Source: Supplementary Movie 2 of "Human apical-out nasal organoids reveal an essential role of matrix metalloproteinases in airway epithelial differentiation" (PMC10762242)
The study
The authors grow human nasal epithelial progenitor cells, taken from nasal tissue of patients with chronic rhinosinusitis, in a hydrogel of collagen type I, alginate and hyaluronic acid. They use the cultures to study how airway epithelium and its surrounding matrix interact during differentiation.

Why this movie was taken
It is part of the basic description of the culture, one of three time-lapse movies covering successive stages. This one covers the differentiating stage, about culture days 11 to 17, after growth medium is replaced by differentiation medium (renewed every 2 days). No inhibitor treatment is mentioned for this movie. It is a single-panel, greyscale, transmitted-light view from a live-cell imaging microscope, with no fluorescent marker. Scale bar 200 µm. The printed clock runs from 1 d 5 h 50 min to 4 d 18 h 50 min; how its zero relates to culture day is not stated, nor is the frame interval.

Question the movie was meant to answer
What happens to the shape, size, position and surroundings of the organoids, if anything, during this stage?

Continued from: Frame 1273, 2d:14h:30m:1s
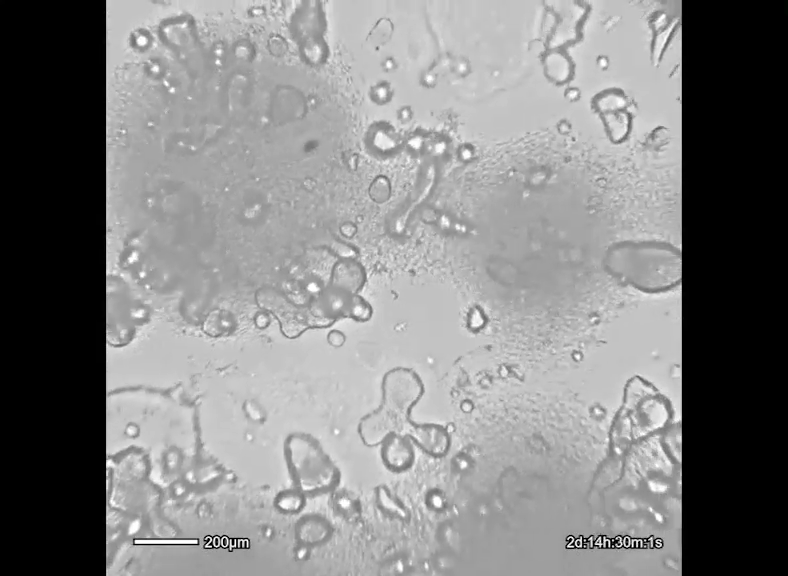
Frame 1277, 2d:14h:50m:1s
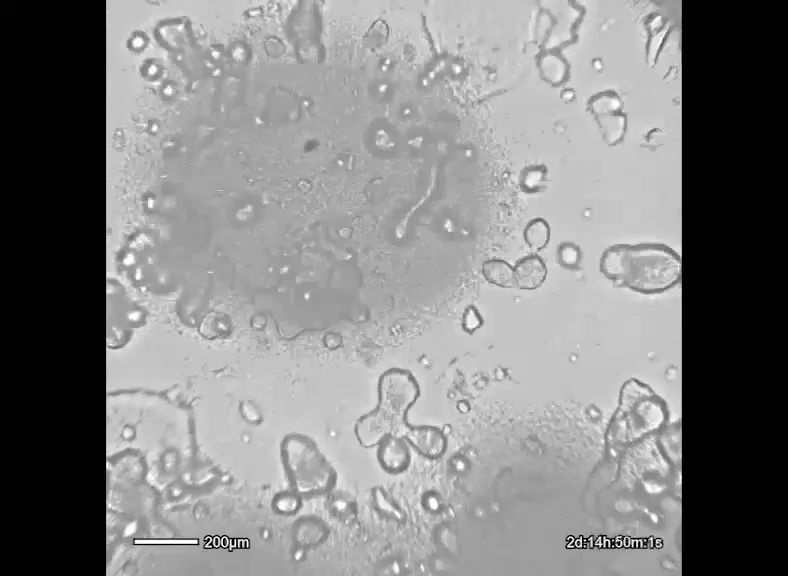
The organoids keep their form over these 20 minutes, and together they drift only about 10–15 µm further in the same direction. What changes is which of them can be seen. Right of centre, a two-lobed body with an oval neighbour becomes crisp as shading lifts. A faint lobe outline was already there, so the body was revealed rather than newly formed. Its thin rim and even, granular interior suggest a thin-walled cyst or flattened epithelium. The crease could mark a neck or two organoids pressed together.

The left dark zone now spreads over the complex beside it and the curved cord in the middle. Thin-edged lobes nearly vanish, while the cord and thicker bodies keep bright cores in place, probably because thick, rounded tissue focuses light. The cord's bright line is therefore not proof of a lumen.

The dark speck again stays fixed while the organoids drift, supporting a shading source outside the gel. The square-cornered sheet keeps its outline, with no resolved crawling.

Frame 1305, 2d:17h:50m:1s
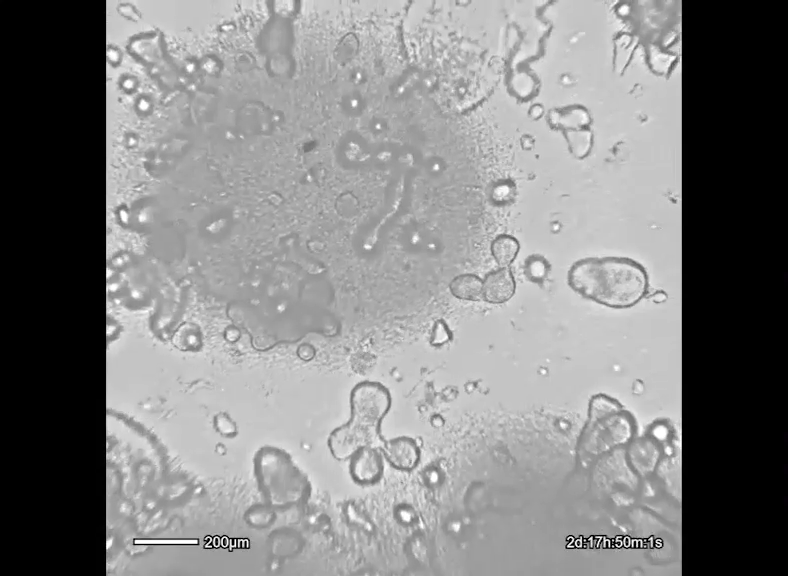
The translucent sheet gives up its sharp corner, and its squared front relaxes into one smooth, sloping arc. The corner still has small tags beside it at first, is blunting by about 2d:15h50m, and ends roughly 50 µm back once shared drift is subtracted. The lower end of the same margin stays almost in place, and faint specks remain where the corner had been. Local loss of adhesion at that point, letting edge tension smooth the front, would explain this and supports the earlier idea of an anchored corner, though neither force nor adhesion is visible.

Lobed organoids also reshape. The two-lobed body draws one lobe into a pear shape pointing at its oval neighbour, so the two now meet at a tapered neck, suggesting a load-bearing contact, not proven fusion. The large oval organoid at the right loses its distinct end cap and becomes smooth, probably through tissue tension or a slight rotation.

Together the organoids drift about 100 µm while the dark speck stays fixed.

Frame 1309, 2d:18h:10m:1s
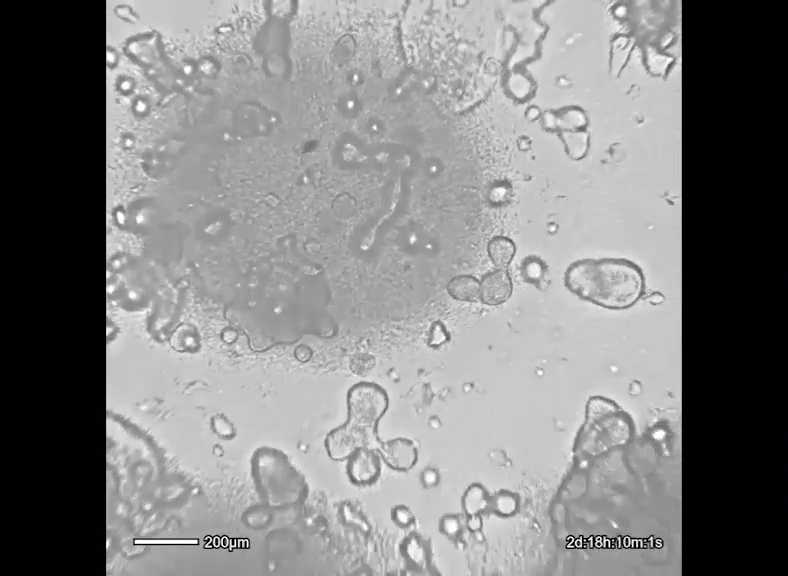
The organoids hold their form over these 20 minutes, drifting together by only about 10 µm, while shading lifts from the lower right and shows more of the epithelium. Two rounded bodies joined by a short bridge become crisp. The left one had already been a faint horseshoe outline, so they were uncovered rather than newly budded. The bridge could be a tissue neck or two organoids touching.

The lobed complex beside them now shows a continuous left border, making it at least 400 µm long. Its internal lines could be partitions between joined organoids or lobes overlapping in depth. Its right-hand round lobe fades as shading shifts over it, but a bright neighbour stays put, so the lobe probably has not collapsed. A small body left of the complex's upper lobe nearly disappears as shading lifts there, which is not evidence of cell death.

The large left zone barely changes meanwhile, so the zones can shift independently, making a single fluid surface sweeping the whole field less likely.

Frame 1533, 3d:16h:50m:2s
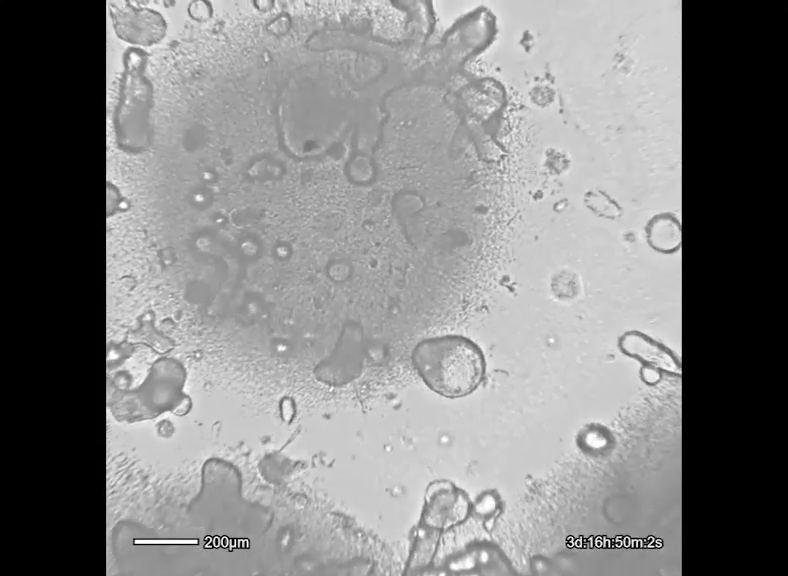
The organoids lower their surface area: neighbouring lobes merge and long bodies round up. The trio that met at a tapered neck still shows three lobes at 2d:21h:50m, but by 3d:1h:40m its notches are filling, and it becomes one L-shaped body, then a boot and finally a wedge. Shading hides inner boundaries, but the changed outline makes true coalescence likely, as expected if cell–cell adhesion and cortical tension let tissue flow together. The four-lobed body's necks also broaden. The large oval shortens and widens, from about 250 × 155 to 240 × 190 µm, while its projected area grows only about 10%, so this is mainly rounding. A clear, granular region opens at the pole bearing a small stalked body and enlarges beside a greyer crescent, perhaps a lumen with one thick wall, though a fold is possible.

The spiky organoid near the top shortens and thickens its spines from about 3d:5h, leaving a rounded body with a few dangling processes.

The organoids drift together by roughly 0.55 mm. Those on the right travel slightly farther than those on the left, so neighbours draw a few per cent closer; gel contraction by cell traction, or gel loss letting them settle, could do this. The speck and main dark zone stay put as organoids pass beneath, and that zone's persistence for 22 hours favours a fixed shading source over a continually shifting fluid surface.

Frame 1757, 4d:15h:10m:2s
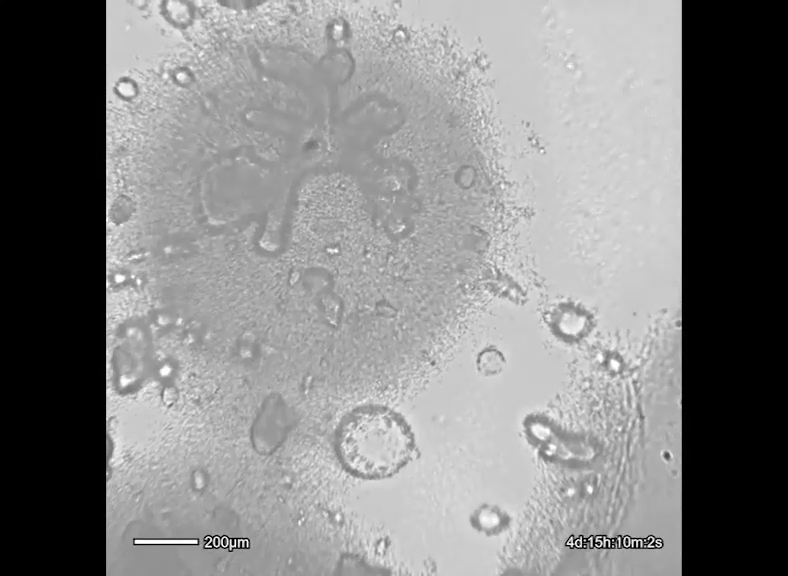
The large oval organoid becomes a symmetrical cyst. Its grey crescent fades by about 4d:0h:30m, the clear region then fills the interior, and the body expands from roughly 240 × 190 to 250 × 225 µm, a rise of almost 30% in projected area that comes mostly after 4d:4h. The small stalked body stays on the same side of the wall throughout, which argues against in-plane rotation as the cause. A lumen opening fully, driven by ion and fluid secretion across a sealed epithelium, would explain this; in other nasal organoids with the apical side inward, lumen size tracks CFTR function (PMC7349680). Polarity is not visible here, and a focus shift could contribute, because a smaller ring to its right also gains a thicker, shaggy rim. The granular lining could be cells seen edge-on or shed material, and it does not show cilia.

Elsewhere the epithelium keeps compacting. The branched organoid's bulb-on-a-neck evens into a blunt finger, its spiky right lobe draws in its processes, and the cord at left gathers into a knotted cluster. A boot-shaped body becomes a compact, angular leaf, so tension does not always produce spheres.

Drift carries organoids about 330–400 µm, and those at the right travel farthest, so the spacing across the field narrows by several per cent. Gel contraction or deformation could do this.

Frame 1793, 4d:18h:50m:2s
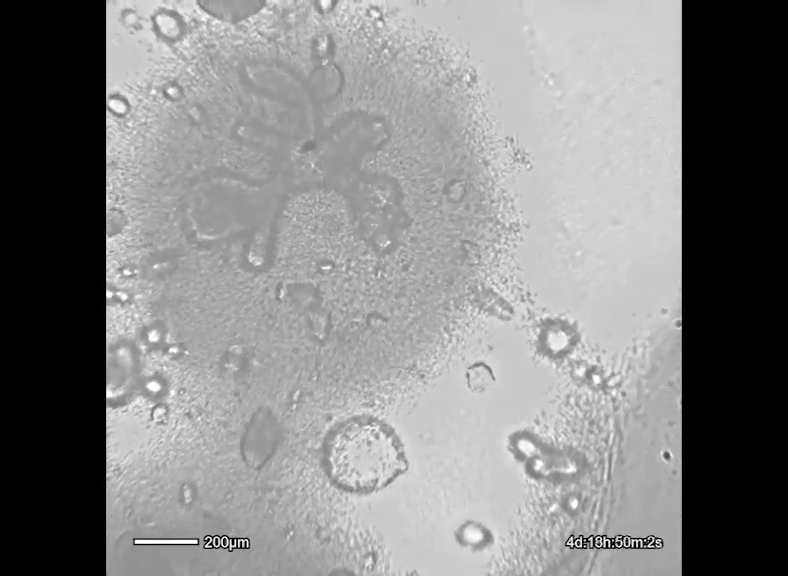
The large cyst keeps enlarging slowly while its wall takes in a small neighbour. Its narrower width grows from about 225 to 240 µm and its centre stays clear, so any fluid-driven inflation continues rather than having reached a plateau. The small body that had stayed attached beside its lower right rim is gradually drawn into the contour, which tapers into a beak. A small body joining the epithelium, or a junction pulling the wall out locally, would explain this; overlap in projection remains possible. The cyst's symmetry was therefore not a stable endpoint.

The small thin ring nearby does not keep its form. From about 4d:16h30m its upper right edge thickens and kinks, while its lower left fades. It may be a thin cyst deflating or folding, but tilting out of focus could look similar.

The branched organoid keeps its arms, and the culture drifts together by about 50–70 µm beneath the fixed speck. At the movie's end, branched, lobed and cystic organoids still coexist.

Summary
Nasal epithelial progenitors live here as cohesive groups in a collagen-containing gel. They probably shape themselves through a balance between matrix grip, which holds arms out, and junctional and actomyosin tension, which rounds them up. None of these molecules is visible.

In the first recording (1d:5h:50m–3d:23h), branched, spiky organoids repeatedly extended and withdrew arms. One arm shortened by about 100 µm by 3d:0h:50m and had re-extended by about 80 µm by 3d:15h:40m, and contacts formed and broke.

The clock then restarts on a field that cannot be matched to the first. There, long arms became rounded lobes within 22 hours. A broad, translucent patch, probably a cell sheet, travelled up, paused, came back and reversed between 0d:22h:40m and 2d:14h:30m, and a compact cluster travelled against the drift from about 1d:21h. From about 3d:1h:40m three touching lobes merged into one body, and by 4d:15h:10m a large oval had become a clear-centred cyst of about 250 µm. Branched, lobed and cystic forms still coexisted at 4d:18h:50m.

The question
The movie answers it partly. Shape clearly changes: arms retract and re-extend (2d:22h:20m–3d:23h), and in the second recording organoids round up (0d:10m–0d:22h:40m) and merge (2d:21h:50m–3d:16h:50m). The restarted clock leaves the order of the two fields unproven within this movie. However, the same group's growth-stage film ends with spiky organoids and their other differentiation film shows rounded, cystic ones, which supports a spiky-to-rounded trend. Size shows no general trend; one cyst gains about half its projected area from 2d:18h to the end. Position changes mostly by shared drift, slow at first and then about 15–60 µm per hour, reaching roughly 0.55 mm between 2d:18h:10m and 3d:16h:50m. Neighbours also draw together across the field by a few per cent per ten hours late on, as a contracting gel would do. Independent movement is clear for the sheet and one compact cluster only. The cause of the drift is open: stage movement, gel contraction or loss, and ciliary propulsion all remain possible. The dark zones are not organoids or digested gel, because they also cover nearly organoid-free gel in the growth-stage film. The dark speck sits in the same place in all three films, so it lies in the optics. Matrix remodelling, cell identity and differentiation cannot be read without markers.

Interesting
1. The translucent patch moved about 40–55 µm per hour, paused and reversed, with concave edges between corners and convex ones while advancing. It could be a repolarising epithelial sheet spreading on a surface or in another plane. Confidence is moderate for active movement and low for cell identity. Live membrane and nuclear labels with z-stacks would show whether it is cellular; Rac or Arp2/3 inhibition would then test for crawling. The compact cluster, at 20–27 µm per hour, poses the same question and could instead be driven by outward-facing cilia, as in other airway organoids (PMC9089294); high-speed imaging of its surface would tell.

2. The arm that withdrew from a granular veil and later re-extended could mean that adhesion, not fate, sets arm length. Confidence is high for the reversal and low for the mechanism. Laser-cutting the tip, blocking integrin β1 or inhibiting myosin II, with fluorescent collagen or beads to map traction, would test it. The same beads would show whether the late convergence of organoids is gel contraction.

3. The oval's crescent cleared as it expanded, while a small attached body kept its place on the wall, which speaks against in-plane rotation. This could mean a lumen filled by CFTR-dependent secretion, as in apical-in nasal organoids (PMC7349680). Confidence is moderate, because focus could contribute and polarity is unknown. Confocal volumes with ZO-1 and apical markers, plus forskolin and CFTR inhibition, would test this and show which way the apical surface faces.

